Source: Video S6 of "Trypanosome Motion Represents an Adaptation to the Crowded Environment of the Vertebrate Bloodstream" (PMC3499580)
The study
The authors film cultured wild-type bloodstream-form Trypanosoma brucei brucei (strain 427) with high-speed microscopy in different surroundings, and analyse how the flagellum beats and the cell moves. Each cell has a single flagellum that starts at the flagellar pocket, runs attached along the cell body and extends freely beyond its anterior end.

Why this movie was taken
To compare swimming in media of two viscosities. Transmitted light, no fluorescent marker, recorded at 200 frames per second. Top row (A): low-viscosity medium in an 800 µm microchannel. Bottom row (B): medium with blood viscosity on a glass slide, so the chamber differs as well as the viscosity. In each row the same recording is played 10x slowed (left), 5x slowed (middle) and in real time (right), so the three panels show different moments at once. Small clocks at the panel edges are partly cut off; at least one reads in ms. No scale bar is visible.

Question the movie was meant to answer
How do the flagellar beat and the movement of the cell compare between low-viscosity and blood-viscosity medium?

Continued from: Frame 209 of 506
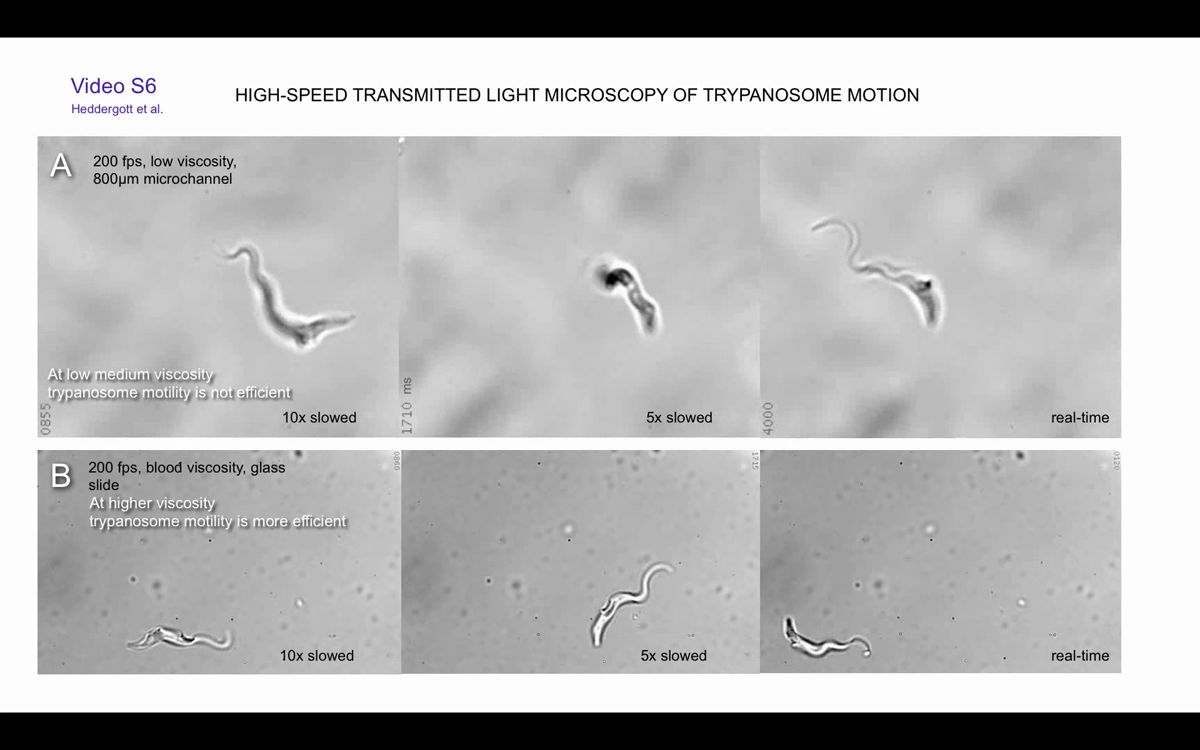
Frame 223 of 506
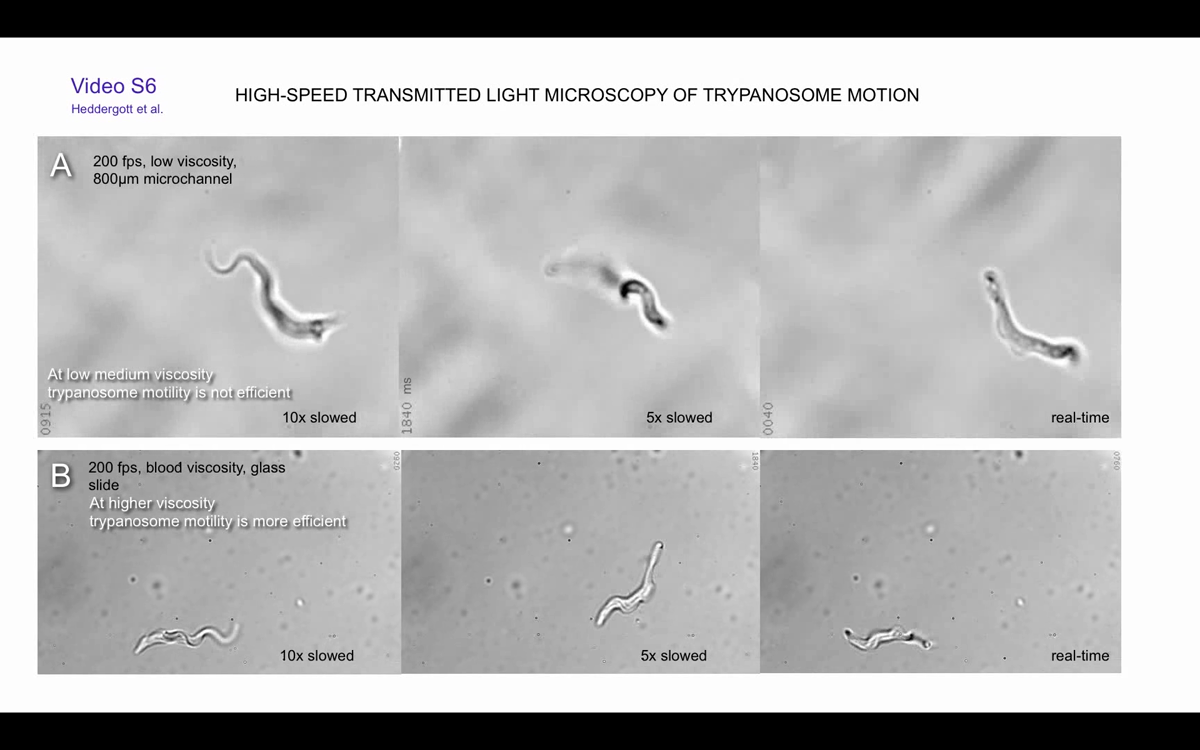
The low-viscosity trypanosome sends bends in the forward-swimming direction, from flagellar tip toward base. Its anterior straightens by about 0.875 s, a new hook forms at the tip, and by 0.915 s that bend is a broad arch behind an opposite hook at the tip. Its posterior hardly advances meanwhile. Poor travel therefore need not come from a reversed wave, at least in this stretch, and probably reflects thrust spent bending and turning the hull. From 1.71 to 1.84 s the coiled front opens out, still out of focus, and the rear gains nothing. From 4.00 to 4.52 s the rear gains about a quarter of a length before the replay restarts.

In blood-viscosity medium, a single tip hook gives way to successive bends along the anterior by 0.92 s, also tip-first. The rear gains about half a length from 0.12 to 0.76 s. After the turn, from 1.715 to 1.84 s, it gains about a sixth, as the posterior it had pivoted on comes into line.

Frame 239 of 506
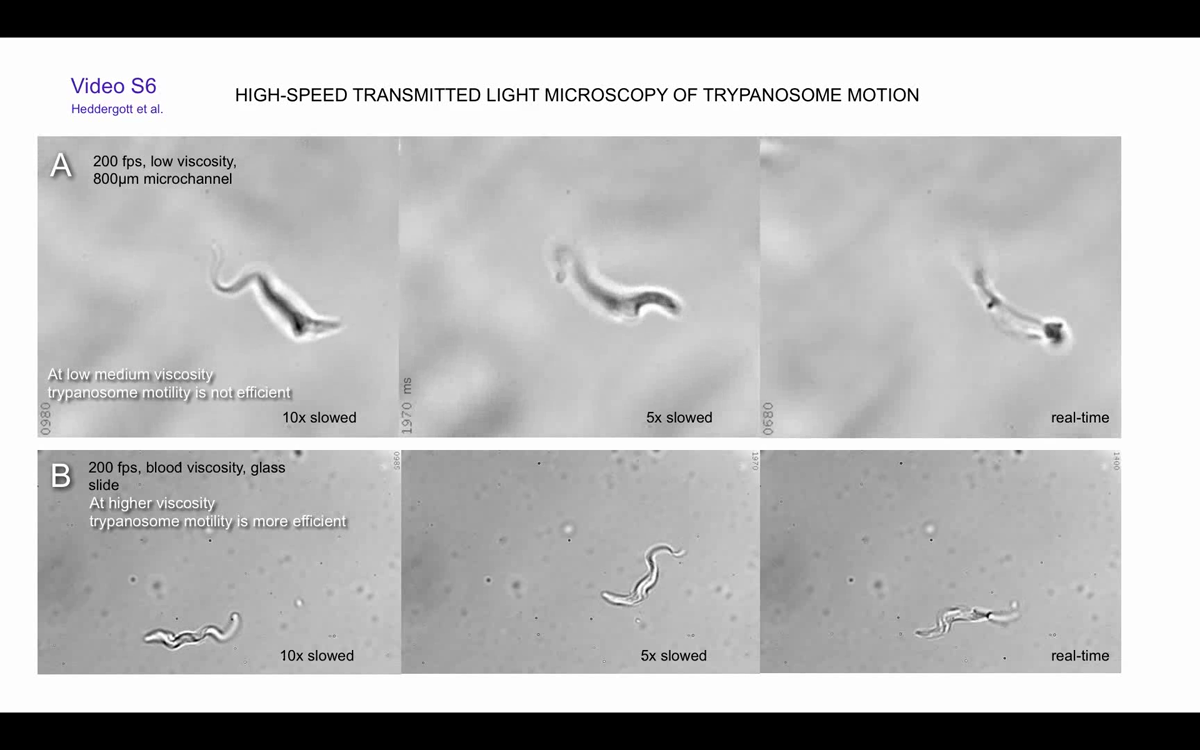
The low-viscosity trypanosome completes a full flagellar beat and gains almost nothing from it. Its anterior straightens by about 0.93 s, hooks over at the tip by 0.95 s, and by about 0.97 s that bend has become an arch behind an opposite tip hook, nearly repeating the 0.915 s pose. That is about 18 beats per second, again tip-to-base, yet the rear tip stays put.

The blood-viscosity cell raises its flagellar tip at about 0.93 s and again near 0.985 s, the same tempo, so my earlier 20 per second was probably slightly high. Its rear advances about a tenth of a length over 0.065 s. Beat rate alone therefore probably does not explain the difference; how each beat moves the hull matters more.

Longer stretches agree: in low viscosity the coiled body flattens from 1.84 to 1.97 s with its rear swinging sideways, whereas the blood-viscosity rear gains rather more than half a length from 0.76 to 1.40 s.

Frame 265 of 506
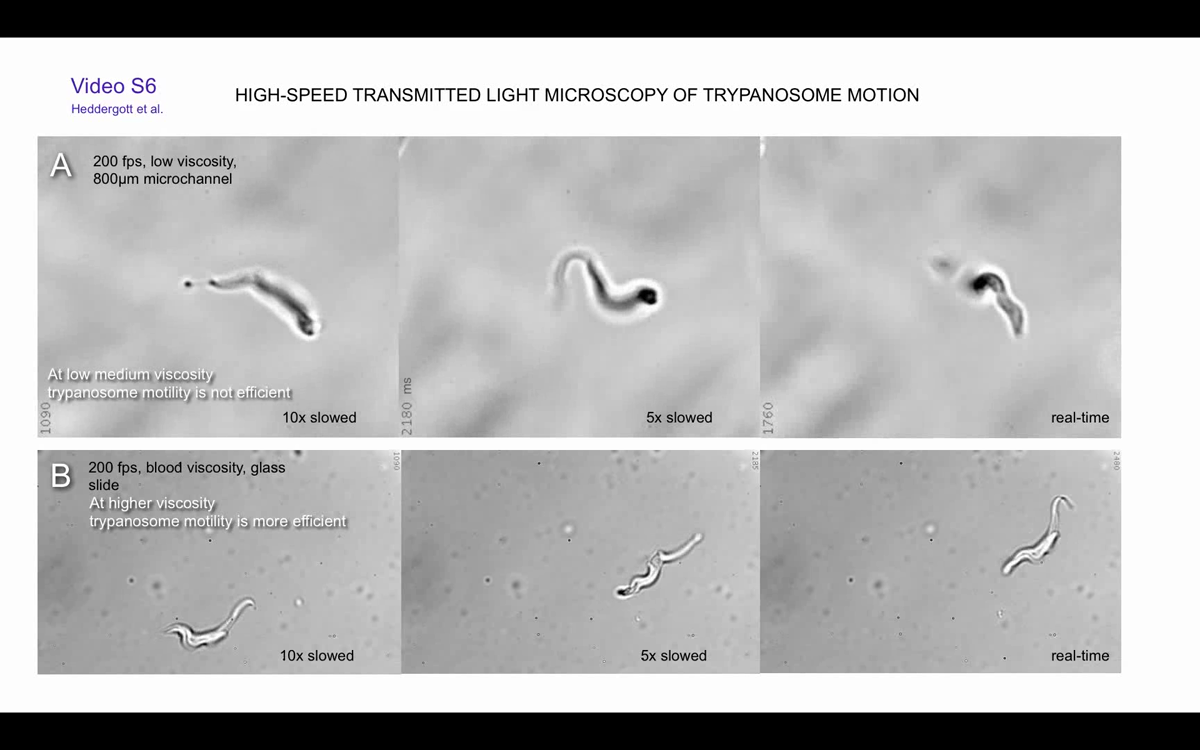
The low-viscosity trypanosome keeps its beat going while its posterior swings through depth on a slower schedule. Its hook-over-arch pose at 0.98 s returns by about 1.035 s, another beat of roughly 55 ms, with the posterior still flat and its tip hardly moved. By about 1.055 s the posterior is a dark, end-on spot, and it stays so to 1.09 s; it also flips from flat to end-on between about 2.11 and 2.155 s. A posterior flat across successive beats probably marks intermittent rolling of a curved body rather than flexing on every beat. Some small rear "gains" I reported earlier may therefore be foreshortening.

In blood viscosity, the flagellum appears extended near 2.00, 2.06 and 2.185 s, which fits a beat of about 60 ms, although the sampling is sparse. That supports similar tempos. This rear, however, advances roughly a fifth of a cell length in 0.1 s (0.985-1.09 s), and about one length from 1.40 to 2.48 s despite the turn.

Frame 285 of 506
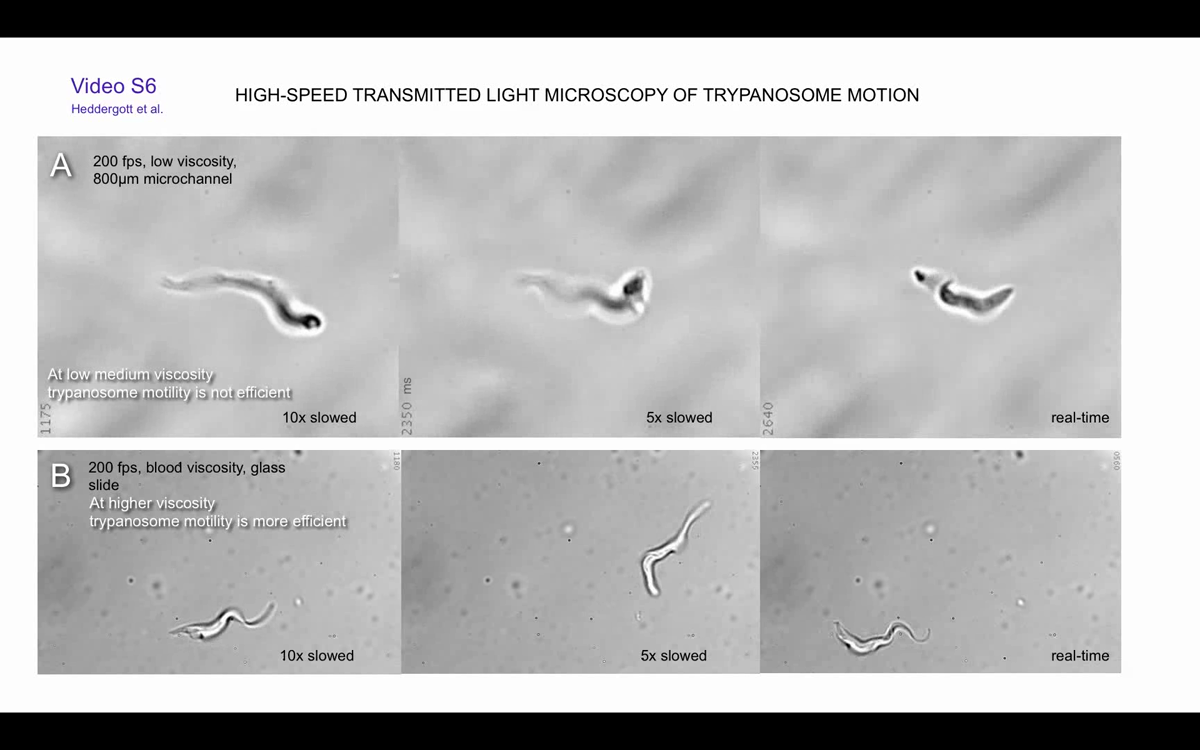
The blood-viscosity trypanosome gives clear evidence of tip-to-base bending. A hook near its flagellar tip at about 1.145 s becomes an arch farther back by 1.165 s, with the tip reaching beyond it by 1.18 s. The arch stays nearly fixed relative to the medium, as if the tip were pushing past it. The rear hardly gains over 0.09 s although the centre moves on by about a tenth of a length, so rear-tip travel is jerkier than travel of the whole cell. From 2.185 to 2.355 s the front points more steeply, leaving an elbow at the trailing posterior, which has come into line by 2.48 s. The path of the whole cell keeps the same heading, so this is swinging of the hull about its course rather than a second turn.

In low viscosity, the posterior stays end-on from about 1.055 to 1.175 s and from 2.155 to 2.35 s, roughly two and three beats. This supports slow rolling or a sustained bend through depth beneath the fast beat. By 2.64 s the ends have exchanged appearance, with the posterior flat and the front compact. From 1.76 to 2.64 s the rear mainly swings sideways.

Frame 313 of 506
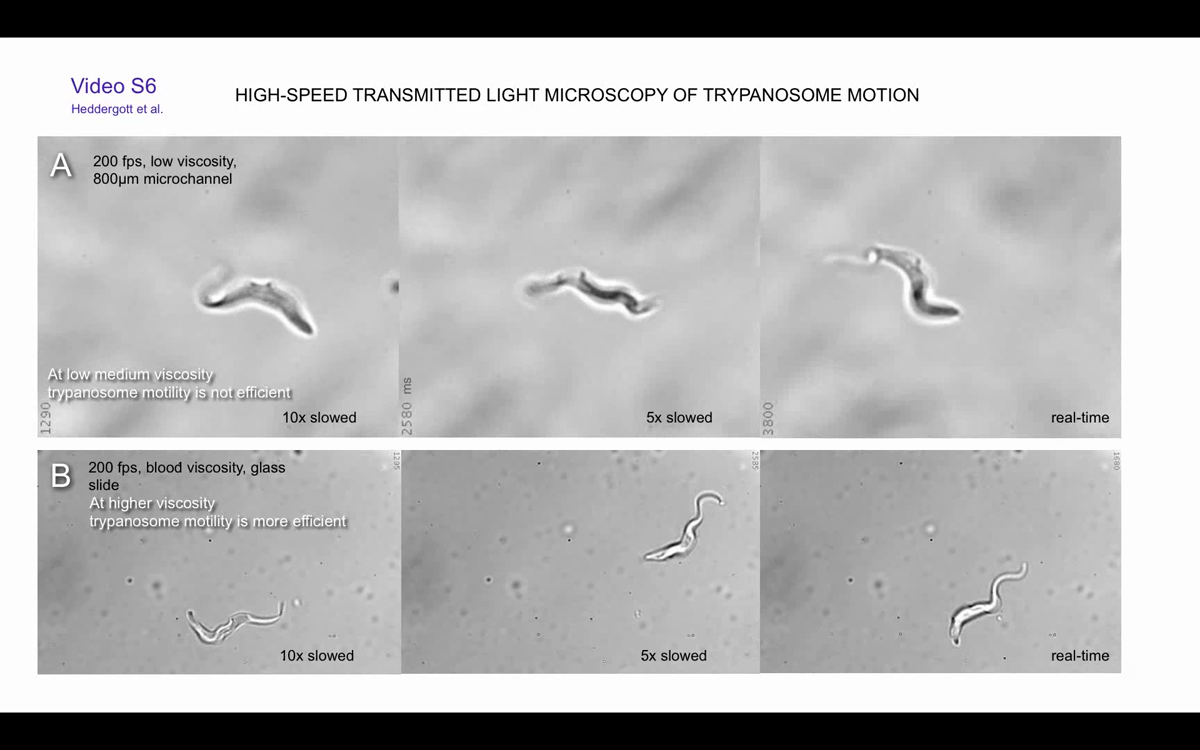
The low-viscosity trypanosome creeps forward unevenly beneath a continuing beat. From 2.64 to 3.16 s its rear stays almost still, time for roughly nine beats at the earlier tempo, while its centre gains only about a tenth of a cell length. By 3.40 s the rear has shifted by about a sixth of a length as the posterior hooks; the front then swings nearly crosswise at 3.60 s and back by 3.80 s, with a similarly small rear shift, partly sideways. Probably each beat pushes the hull forward only slightly, and more when its curved body happens to lie favourably.

That curvature still turns through depth: the end-on posterior opens out by about 1.235 s and stays flat to 1.29 s, while the front briefly darkens near 1.255 s. This fits slow rolling beneath the beat.

In blood-viscosity medium, the rear advances about nine-tenths of a length from 0.56 to 1.68 s despite turning. From 1.18 to 1.295 s the posterior hooks up, so its tip moves mostly sideways and forward travel is slower. The elbow I saw straighten after 2.355 s is followed by an opposite bend by 2.585 s, so bending of the posterior recurs and is not only steering.

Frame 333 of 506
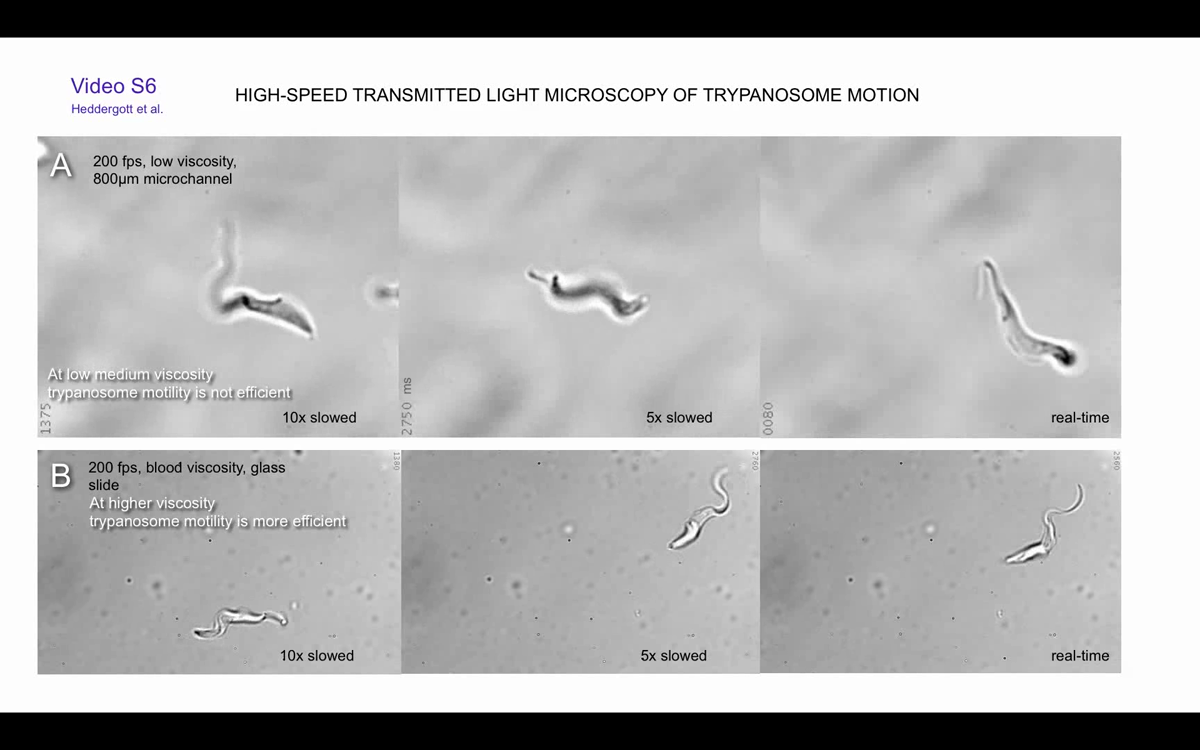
The trypanosome at blood viscosity carries a curved posterior that changes side far more slowly than its flagellum beats, and it still advances. The rear has been bent to one side since about 1.15 s, remains hooked at 1.295 s, comes nearly into line around 1.35 s and bends the opposite way by about 1.38 s. Meanwhile tip-to-base bends keep passing along the flagellum about every 55-60 ms and fade toward the thick hull. A bend held for several beats and then reversed is probably a curved hull rolling about its long axis, the rotation known from swimming trypanosomes (PMC4288712), rather than ordinary beat flexing.

A matched stretch of about 0.17 s, roughly three beats, separates the two cells. From 2.585 to 2.76 s the blood-viscosity rear gains about a fifth of a length. From 2.58 to 2.75 s the low-viscosity posterior hooks up and returns with almost no net gain, while its front goes from compact to stretched.

Elsewhere in low viscosity, the posterior stays flat and in place from 1.29 to 1.375 s as the front unfolds out of focus, nearly at right angles. Thrust there probably changes direction between beats and partly cancels.

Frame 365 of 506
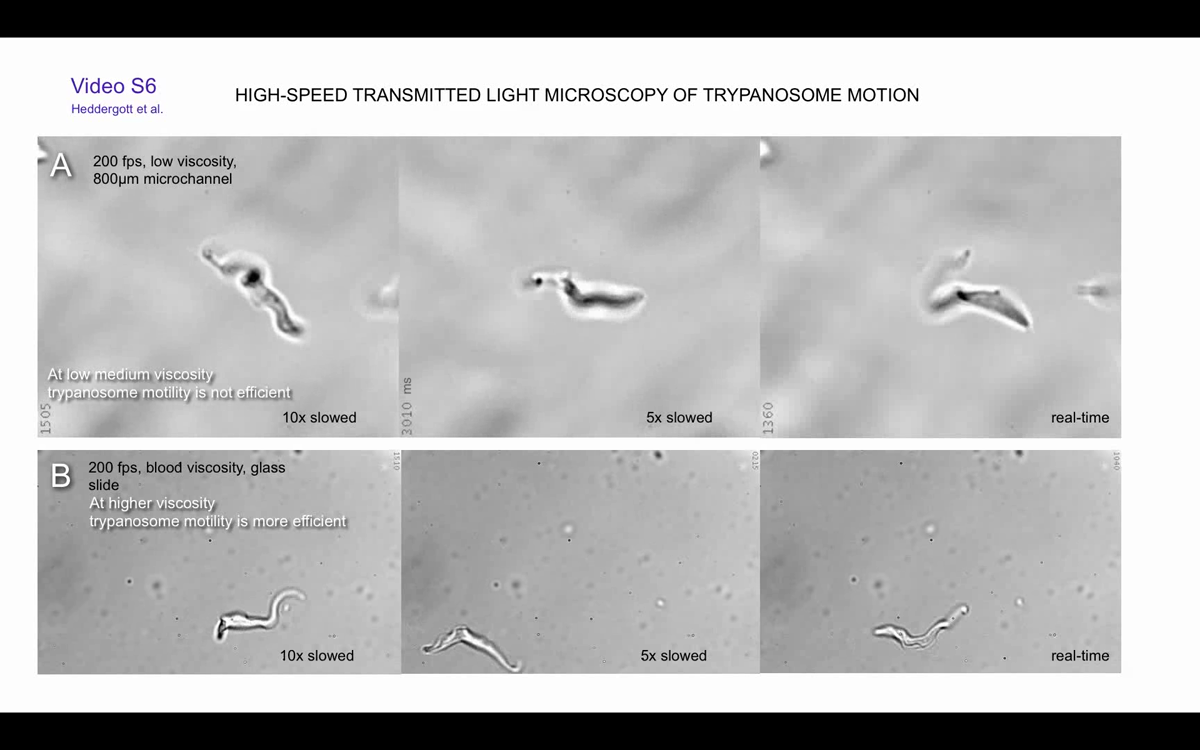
The blood-viscosity trypanosome enters its turn with both ends bending together. From about 1.42 s successive tip bends lean to the same side, raising the front at 1.45 and again near 1.49 s, while the posterior starts to hook the opposite way by about 1.46 s and is sharply hooked by 1.51 s. The turn is therefore spread over several lopsided beats, and no clear order between front and rear can be read. A slowly rolling curved hull could supply the posterior hook, and the lopsided tip bends the new heading.

Over matched stretches of 0.13 s, roughly two beats, its rear gains about a sixth of a length (1.38-1.51 s). The low-viscosity rear shifts at most about a tenth (1.375-1.505 s), mostly as its body swings onto a steeper angle. Its middle darkens by 1.485 s while both ends remain visible, so the arch through depth probably moves along the body.

Later its posterior stands end-on from about 2.87 to 2.98 s and lies flat by 3.01 s, with no gain since 2.75 s. These episodes recur irregularly and outlast single beats, supporting intermittent rolling of a curved hull.

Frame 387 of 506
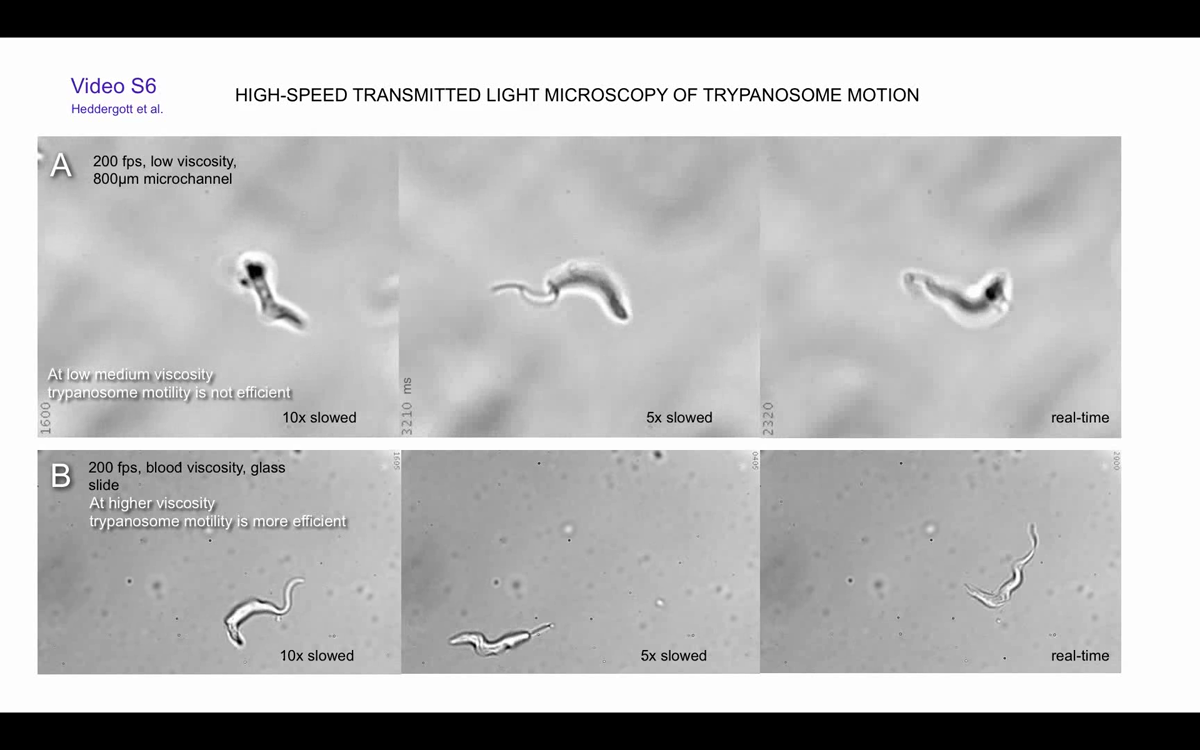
The blood-viscosity trypanosome keeps its flagellum beating at normal tempo and in the same direction through the turn. Its tip hooks over near 1.54 s and again near 1.59 s, and the raised S-shape between them also returns after roughly 50 ms. That is about 20 beats per second, so 15-20 covers my estimates. Every bend still starts at the tip and runs toward the base, so no reversed wave is needed to turn this cell, although reversals do reorient trypanosomes elsewhere (PMC4752354). Meanwhile the sharply kinked posterior opens into a broad arch and the front points more steeply. Its rear gains about three-quarters of a cell length from 1.04 to 2.00 s.

In low viscosity, the cell lies mostly flat from 3.01 to about 3.17 s, flexing over several beats without moving its rear, so lying flat alone does not make beats productive. The rear shifts only by 3.21 s, as the posterior bends, partly sideways. From 1.505 to 1.60 s the dark mid-body region stays put while the front foreshortens into it. This weakens my idea of an arch moving along the body and better fits the front tipping through depth.

